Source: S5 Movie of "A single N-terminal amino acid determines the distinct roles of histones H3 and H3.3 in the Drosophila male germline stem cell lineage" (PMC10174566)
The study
The authors swap residue 31 between H3 and H3.3, express the tagged wild-type or mutant histones in early male germ cells with nos-Gal4, and examine germ cells and histone behaviour.

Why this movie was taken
It follows the mutant H3.3S31A (serine 31 changed to alanine) in a germline stem cell (GSC) in a dissected adult testis, live on a spinning disc confocal. Heat shock switches the tag: old histone carries EGFP (green), new histone mCherry (red). Filming was 12 to 25 h after heat shock. Three panels, left to right: merge, old H3.3S31A alone (grey), new H3.3S31A alone (grey). Yellow asterisk: hub, the somatic cells to which GSCs attach. The paper does not explain the dashed outlines. Each frame is reconstructed from 10 optical sections 1 µm apart. Frames are 5 min apart; the printed clock runs from -40 to 10 min, with metaphase as zero. Scale bar 5 µm.

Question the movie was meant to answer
How are old and new H3.3S31A distributed as a GSC divides?

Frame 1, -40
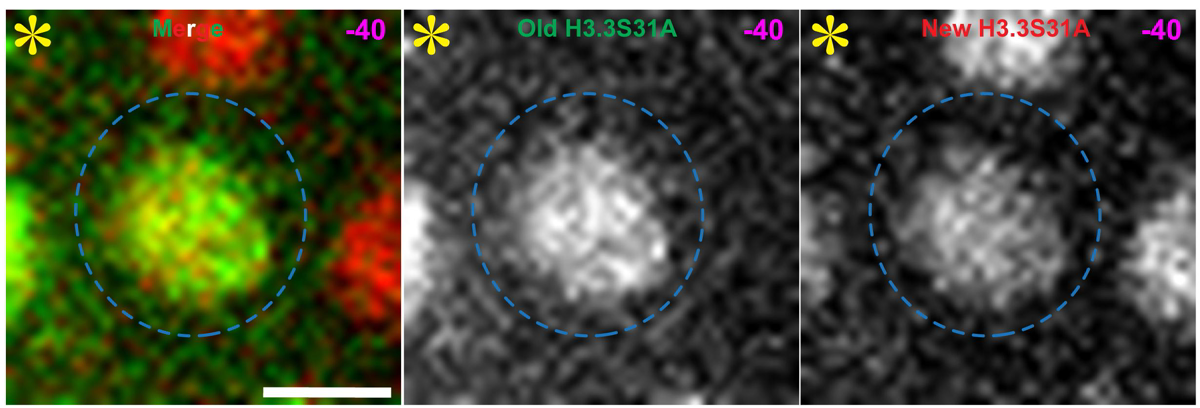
This germline stem cell (GSC) is still in interphase, probably G2 given that metaphase is 40 min away and that G2 fills most of a male GSC's cycle (9-12 h of 12-16 h; PMC9640340). Old and new H3.3S31A lie together in one rounded nucleus about 6 µm across. Both histones are mottled and largely intermixed, but old histone is relatively stronger on one flank, beside the hub-to-away axis, and in some small patches. No condensed chromosomes are resolved. The dashed outline probably marks the cell, since it encloses a dim rim of cytoplasm around the nucleus.

The hub, toward the asterisk, signals to attached GSCs to keep them as stem cells. A GSC normally divides to leave one daughter at the hub and displace the other, the gonialblast, which differentiates. In earlier work, old H3 went mainly to the stem-cell daughter, whereas H3.3 was shared more evenly. Residue 31 is one of the few differences between them: alanine in H3, and in H3.3 a serine that can be phosphorylated in mitosis. The S31A swap asks whether an H3-like residue is enough to make old H3.3 segregate unequally.

Neighbouring nuclei differ: two carry mostly new histone and one mostly old, probably reflecting different histories of tag switching, division and histone turnover.

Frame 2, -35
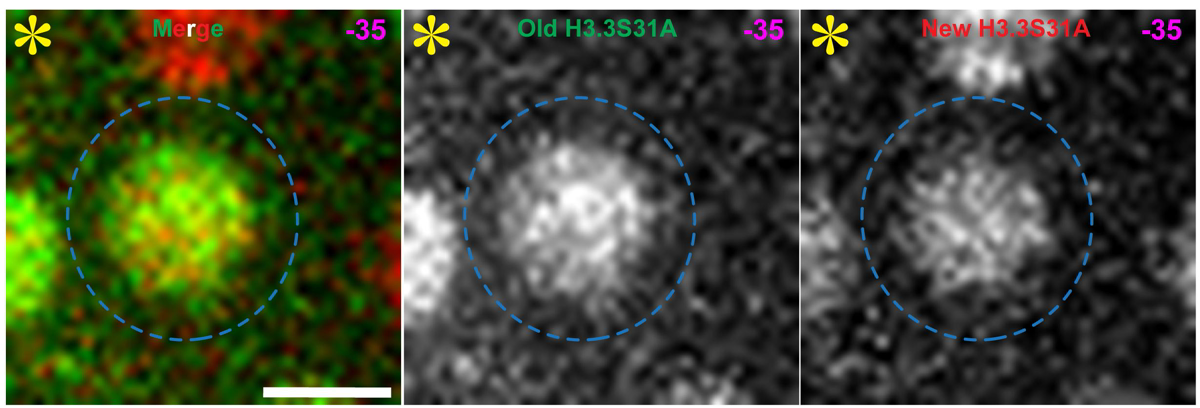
The GSC is still in interphase, with no visible step toward mitosis. Its nucleus remains round and about 6 µm across, and old and new H3.3S31A are still finely intermixed, with no condensed threads. At 35 min before metaphase this still fits G2, though histone signal alone cannot exclude late S phase.

The old-histone patch noted on the side away from the hub has not persisted: old H3.3S31A is now brightest toward the nuclear interior. Nucleosomal histones generally exchange too slowly to move across a nucleus in 5 min, so this probably reflects chromatin motion, slight nuclear rotation or noise. The patch should not be read as early sorting of old histone.

The new-histone-rich neighbour away from the hub has largely left view, while more of the old-histone-rich one has entered and shows some new histone too. The germ cells have probably shifted slightly within the living testis; their histone content need not have changed.

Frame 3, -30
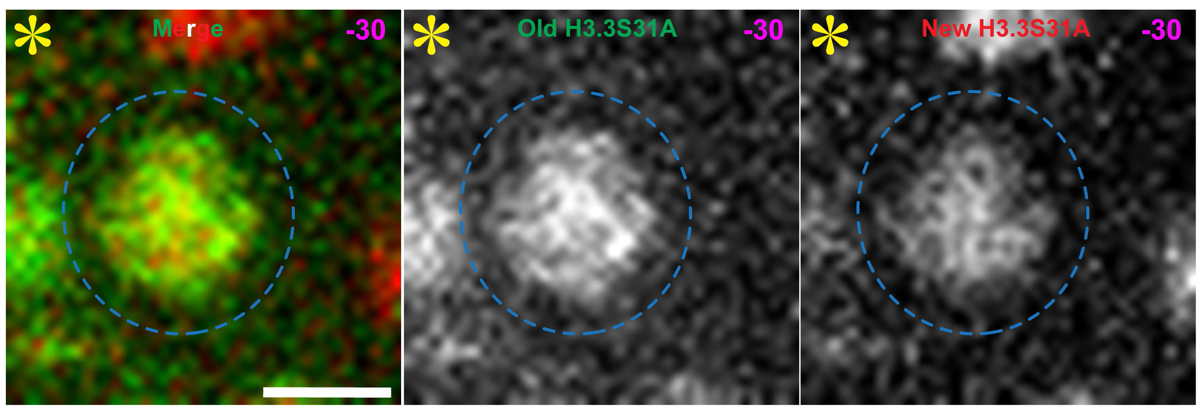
The GSC remains in interphase, probably G2, with no detectable start to chromosome condensation 30 min before metaphase. Its nucleus is still round, just under 6 µm across, and holds old and new H3.3S31A in overlapping territory. New histone shows a few small dark gaps, but its grain is no coarser than before and no separate threads have formed, so the gaps are probably noise.

Old H3.3S31A is again bright in a small patch on the side away from the hub, as well as in the interior. Taken as a whole, the half of the nucleus away from the hub carries hardly more old histone than the hub-facing half, and new histone shows the same slight lean. The patch is therefore more likely a local fluctuation or a denser bit of chromatin than sorting of old histone. Even a real patch would not predict inheritance, because sister chromatids have yet to be condensed, aligned on a spindle and separated.

The old-histone-rich neighbour appears dimmer while a new-histone-rich one on the opposite side comes further into view, which fits continued small shifts of the tissue better than histone turnover within 5 min.

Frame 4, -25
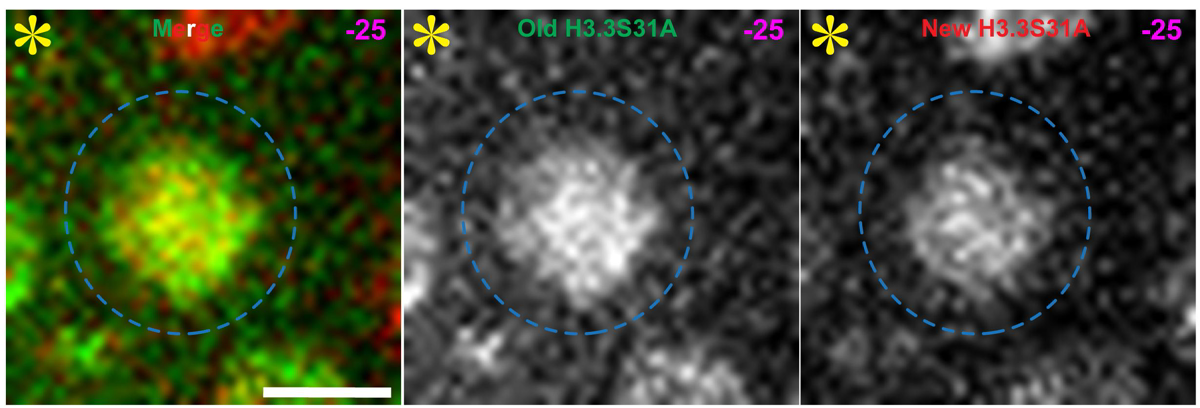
The GSC is still in interphase, most likely G2, 25 min before metaphase. Old and new H3.3S31A fill the same rounded nucleus as a fine, intermixed grain, with no separate chromosome threads. Both histones cover slightly less area than 5 min ago, by a similar 7-12%, which takes only a few percent off a nucleus still about 5.5 µm across. Because the two shrink together and the outline has already varied this much from frame to frame, a small shift in depth or noise explains it as well as chromatin compaction.

Old H3.3S31A is stronger toward the side away from the hub, now across a broader area, by about 15-20% over the hub-facing half. New histone does not share that lean here, so it may be a real regional difference in old-histone content, but it says nothing yet about which daughter will inherit it.

A neighbouring nucleus rich in old histone, with some new, comes into view farther from the hub while those on the two flanks recede, consistent with continued tissue drift.

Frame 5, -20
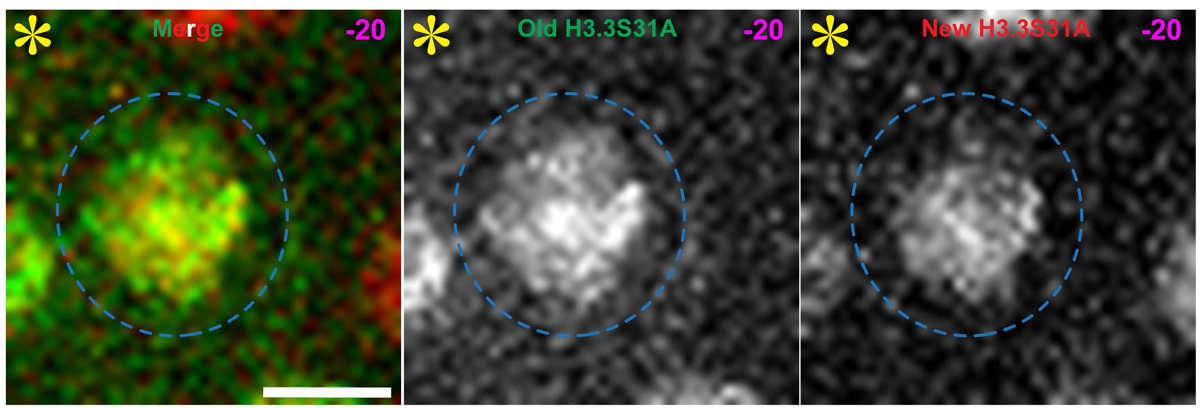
The GSC shows no clear compaction 20 min before metaphase and is probably still in G2. Old H3.3S31A looks more uneven, with brighter clumps about 1 µm wide in the nuclear interior and at the edge away from the hub, but the unevenness is only slightly above that of earlier frames. The nucleus is unchanged at about 5.5 µm across and no separate chromosomes are resolved.

New H3.3S31A is also brighter at that far edge, by about as much as old, so the clump contains both histones. This fits locally denser chromatin, perhaps a heterochromatic block against the nuclear envelope, better than old histone sorting away from new.

One flank, beside the hub-to-away axis, remains relatively richer in old histone, as it has been since -40. This steadier difference probably reflects uneven histone content across the nucleus. It lies crosswise to the axis on which GSCs usually divide, so it gives no reason to expect either daughter to receive more.

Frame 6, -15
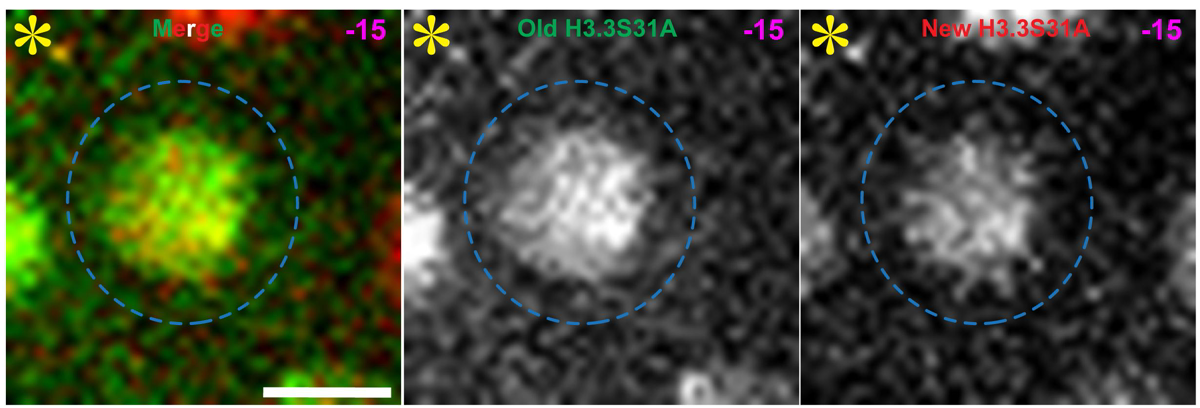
The GSC has not moved clearly into prophase: 15 min before metaphase, its chromatin is still one rounded mass with no separate chromosomes. The separate interior clump of old H3.3S31A seen at -20 has blended back into a fine grain, so it was probably a fluctuation. Old histone remains stronger on the side away from the hub, where new histone is also bright and by about the same 20%, so the region probably holds denser chromatin containing both, not old histone sorted apart.

The area of new histone is unchanged and that of old is at most about 5% smaller, leaving the nucleus about 5.4 µm across. That is within the frame-to-frame variation, so there is no sign yet that the chromatin as a whole has begun to condense. If metaphase does follow in 15 min, essentially all visible condensation must still lie ahead, and nothing yet bears on inheritance.

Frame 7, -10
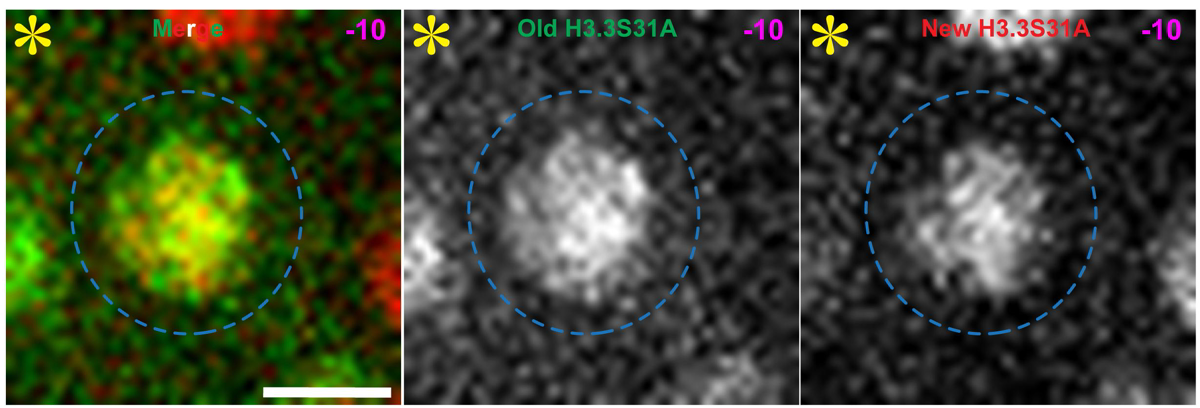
The GSC's chromatin is still one rounded mass with no separate chromosomes 10 min before metaphase, so prophase condensation is not yet visible. The nucleus stays about 5.4 µm across and neither histone has lost area. The hub-facing edge of old H3.3S31A looks dimmer in places, but the margin along the hub-to-away axis has not moved. The one change that could be an early step is in new histone, whose bright core is somewhat larger and stronger than in earlier frames; chromatin beginning to pull together inside an unchanged nucleus could do this, but so could a small shift in depth.

Old and new histone are both bright in the nuclear interior and both somewhat stronger in the half away from the hub, probably in the same dense chromatin. A small patch at the edge away from the hub looks richer in old histone, but since new histone shares the broader lean, the patch is weak evidence for uneven old-histone content. The sister chromatids are not yet separated, so it does not show which daughter would inherit that histone.

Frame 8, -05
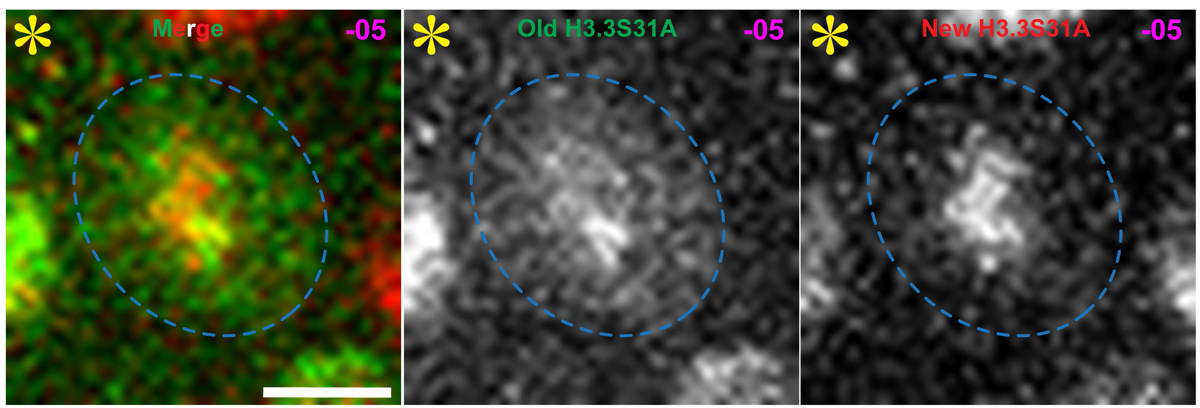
The GSC has entered mitosis, probably prometaphase. Within 5 min its nucleus, 5-6 µm across, has given way to a compact, irregular chromosome mass, clearest in new H3.3S31A at about 3 by 4.5 µm. Essentially all visible condensation occurred in this interval.

Old H3.3S31A now also spreads as a haze through most of the outlined cell, where the cytoplasm was much darker before. The signal concentrated on chromatin falls by about 60% for old histone but only about a third for new, while the cell's total falls little, about 13% for each. Old histone has thus largely been redistributed, not lost. The nuclear envelope has probably become permeable, releasing old histone not bound in chromatin; its state is not labelled, and in fly neuroblasts the envelope becomes leaky without being fully dismantled (PMC8491657). New histone shows only a faint haze, perhaps because less of it is free.

On the chromosomes, old histone is concentrated in short streaks in the part farther from the hub, about 1 µm from the centre of the new-histone mass. That part also carries new histone; the rest is relatively richer in new. This could reflect differences among chromosomes or regions. The sisters have not visibly separated, so it does not yet show unequal inheritance. The redrawn outline is longer along the hub-to-away axis, suggesting cell elongation, but no spindle is labelled.

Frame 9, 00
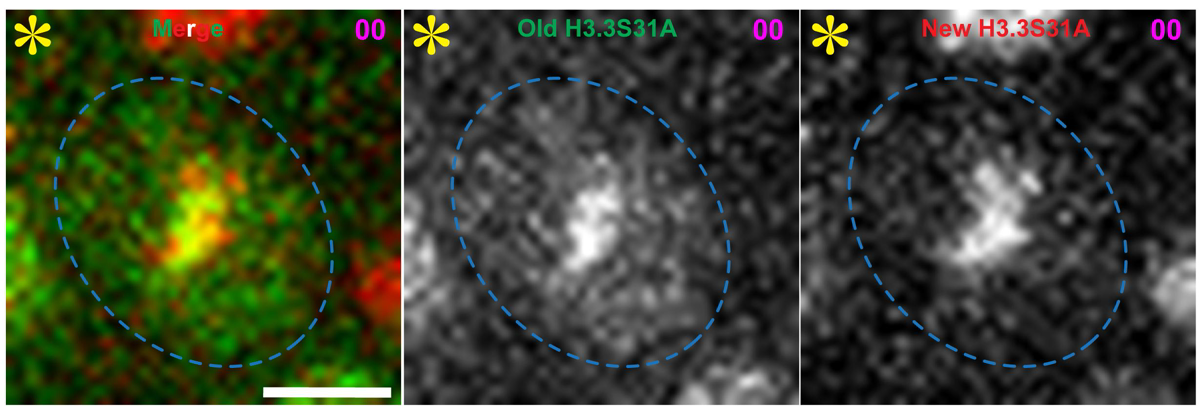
The GSC has reached metaphase: over 5 min the irregular chromosome mass has become a bar about 4-5 µm long and 2-2.5 µm wide. The bar lies across the hub-to-away axis, tilted some 25° from a right angle to it, and the outlined cell is longest along that axis. Microtubules have probably aligned the chromosomes on a spindle whose poles face roughly toward and away from the hub. That orientation is typical of GSCs, whose spindles point at the hub junction (PMC2930853), and would place one daughter at the hub, although no spindle is labelled.

Old H3.3S31A now runs along most of the plate, so its concentration at -05 in the part farther from the hub probably reflected unaligned chromosomes, not sorting. Both histones overlap broadly, with new alone extending slightly past the plate's ends: the plate is about 3.5 µm long in old histone and 4.2 µm in new. Toward and away from the hub the two are centred together to within about 0.1 µm, below what this imaging can resolve, so the plate shows no old-histone side facing the stem-cell daughter. Sisters are still together, so inheritance remains open.

Old histone's cytoplasmic haze persists, consistent with an unbound pool still free to mix through the cell.

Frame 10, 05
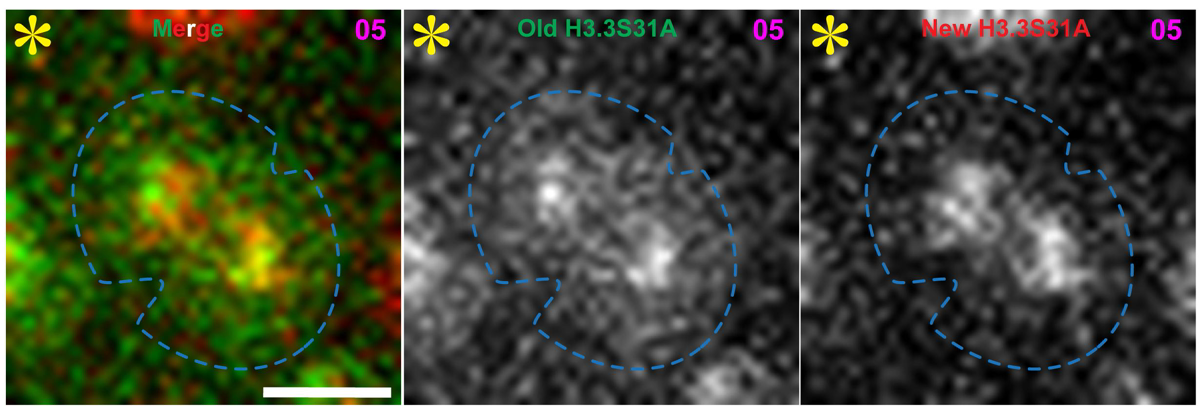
The GSC has separated its sister chromatids and is dividing, probably in mid to late anaphase. The metaphase plate has become two chromosome sets about 4-4.5 µm apart, one toward the hub and one away. This supports the spindle orientation inferred at metaphase and positions one daughter to keep hub contact. The redrawn outline is notched on both sides between the sets, with about 6 µm still open, suggesting that an actomyosin furrow has begun to pinch the cell, though neither membrane nor myosin is labelled and the halves remain joined.

Inheritance can now begin to be judged: both sets carry old and new H3.3S31A, with no one-sided partition. Old histone forms a compact focus in the hub-side set, skewed toward the hub, and a broader, similarly bright patch in the far set. Summed over each set, old and new are each shared nearly equally, with at most 10-15% more in the far set. Old relative to new is therefore the same in both sets. A modest bias could still hide under old histone's persistent cytoplasmic haze.

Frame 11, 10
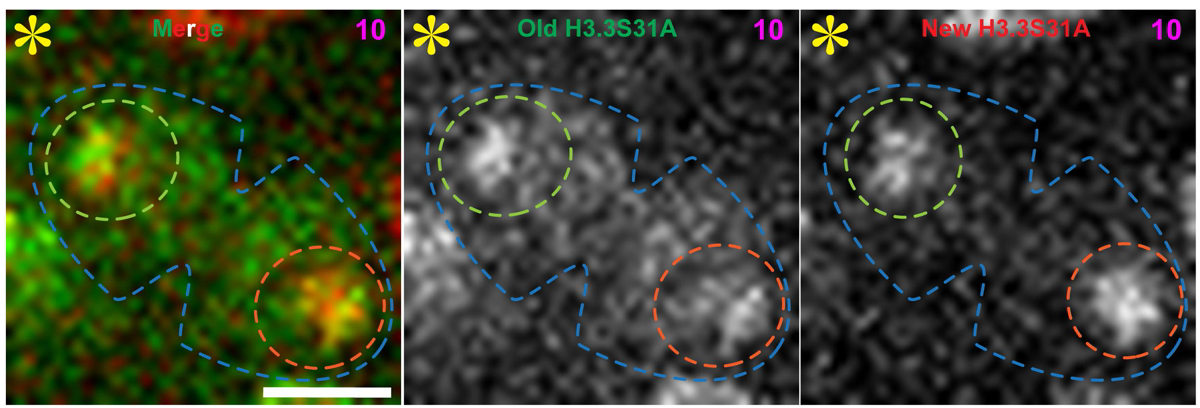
The GSC is in telophase, with cytokinesis well under way but unfinished. The sister sets have moved from about 4-4.5 µm apart to about 10-11 µm, one near the hub and one at the cell's far end, so they parted faster in this interval than in the one before. Spindle elongation probably drove this. The drawn waist narrows from about 6 to 3.5 µm, consistent with a contracting actomyosin ring. Each set is still a compact mass 2-3 µm wide inside its new circle, which probably marks that daughter's chromatin or future nucleus, so decondensation has barely begun.

Both daughters inherit old and new H3.3S31A. The clearest difference is in new histone, about 1.4-1.6 times stronger in the far set, the prospective gonialblast. Old histone has its brighter focus in the hub-side set, but its total is between equal and about 1.25 times higher there, depending on how its cytoplasmic haze is subtracted. Old relative to new is thus roughly 1.5-1.7 times higher on the hub side. A difference in depth should dim both histones in the same set, so it does not easily explain this, but uneven haze and noise may contribute, and the skew was absent 5 min earlier. One division cannot establish a bias; background-corrected measurements across many divisions are needed.

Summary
A male germline stem cell (GSC) attaches to the hub, whose signals maintain stemness, and usually divides to place one daughter there and displace the other. From -40 to -10, this GSC kept old and new H3.3S31A intermixed in one rounded nucleus 5.5-6 µm across, with no lasting compaction. From about -20 both histones were somewhat stronger in the half away from the hub, probably in shared dense chromatin; old was relatively enriched only on one flank, crosswise to the hub axis. By -05 the chromatin had collapsed into a compact mass and old-histone haze filled the cell, probably because the nuclear envelope had become permeable. At 00 the chromosomes formed a metaphase plate across the hub-to-away axis, both histones overlapping along most of it. By 05 the sister sets were about 4-4.5 µm apart, one toward the hub, and the redrawn outline was notched between them. By 10 they were 10-11 µm apart in telophase, still compact, with a narrower but open waist. Spindle forces and an actomyosin ring probably drove these steps, but neither was labelled.

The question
Partly answered. Old and new H3.3S31A intermix before division (-40 to -10) and are centred together on the metaphase plate (00). Both sister sets inherit both histones (05, 10), so segregation is not all-or-none. At 05 each histone is shared nearly equally. At 10 new histone is about 1.4-1.6 times stronger in the far set, the prospective gonialblast, while old is equal to 1.25 times stronger at the hub. Old relative to new is then some 1.5-1.7 times higher in the stem-cell daughter, an H3-like direction. The same measurement on the companion movies urges caution: the ratio is about 1 in the H3.3 movie, but 1.2-1.6 in the H3A31S movie presented as symmetric, and it does not recover the asymmetry reported for the H3 movie. Single rendered divisions therefore cannot settle the size of the bias or show that alanine 31 causes it.

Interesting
1. Old H3.3S31A haze appears at -05 and persists to 10, with little matching new-histone haze. Signal on chromatin falls about 60% for old but a third for new, while the cell total falls little, so old protein may include a chromatin-free pool that could re-enter both nuclei and blur inherited differences. Better detection of EGFP is an unlikely full explanation: in the companion H3 movie the haze is in new, mCherry-tagged histone, and the H3A31S movie shows little in either. Swap the tags, and measure mobility by photobleaching or fluorescence correlation spectroscopy.

2. At metaphase, new histone extends past old at the plate's ends (about 4.2 against 3.5 µm). Some chromosomes or chromosome regions may have incorporated more new H3.3S31A, perhaps through transcription-linked replacement. Confidence is low, given noise and possible channel misalignment. Chromosome spreads with DNA FISH, with beads to check alignment, would test it.

3. Neighbouring nuclei have very different old-to-new ratios. Heat-shock switching may vary between cells, or they may differ in divisions and turnover since the switch. The difference is fairly secure, though depth contributes; its cause is unknown. Genotype the switch in situ and follow individual cells from heat shock, with stage markers.

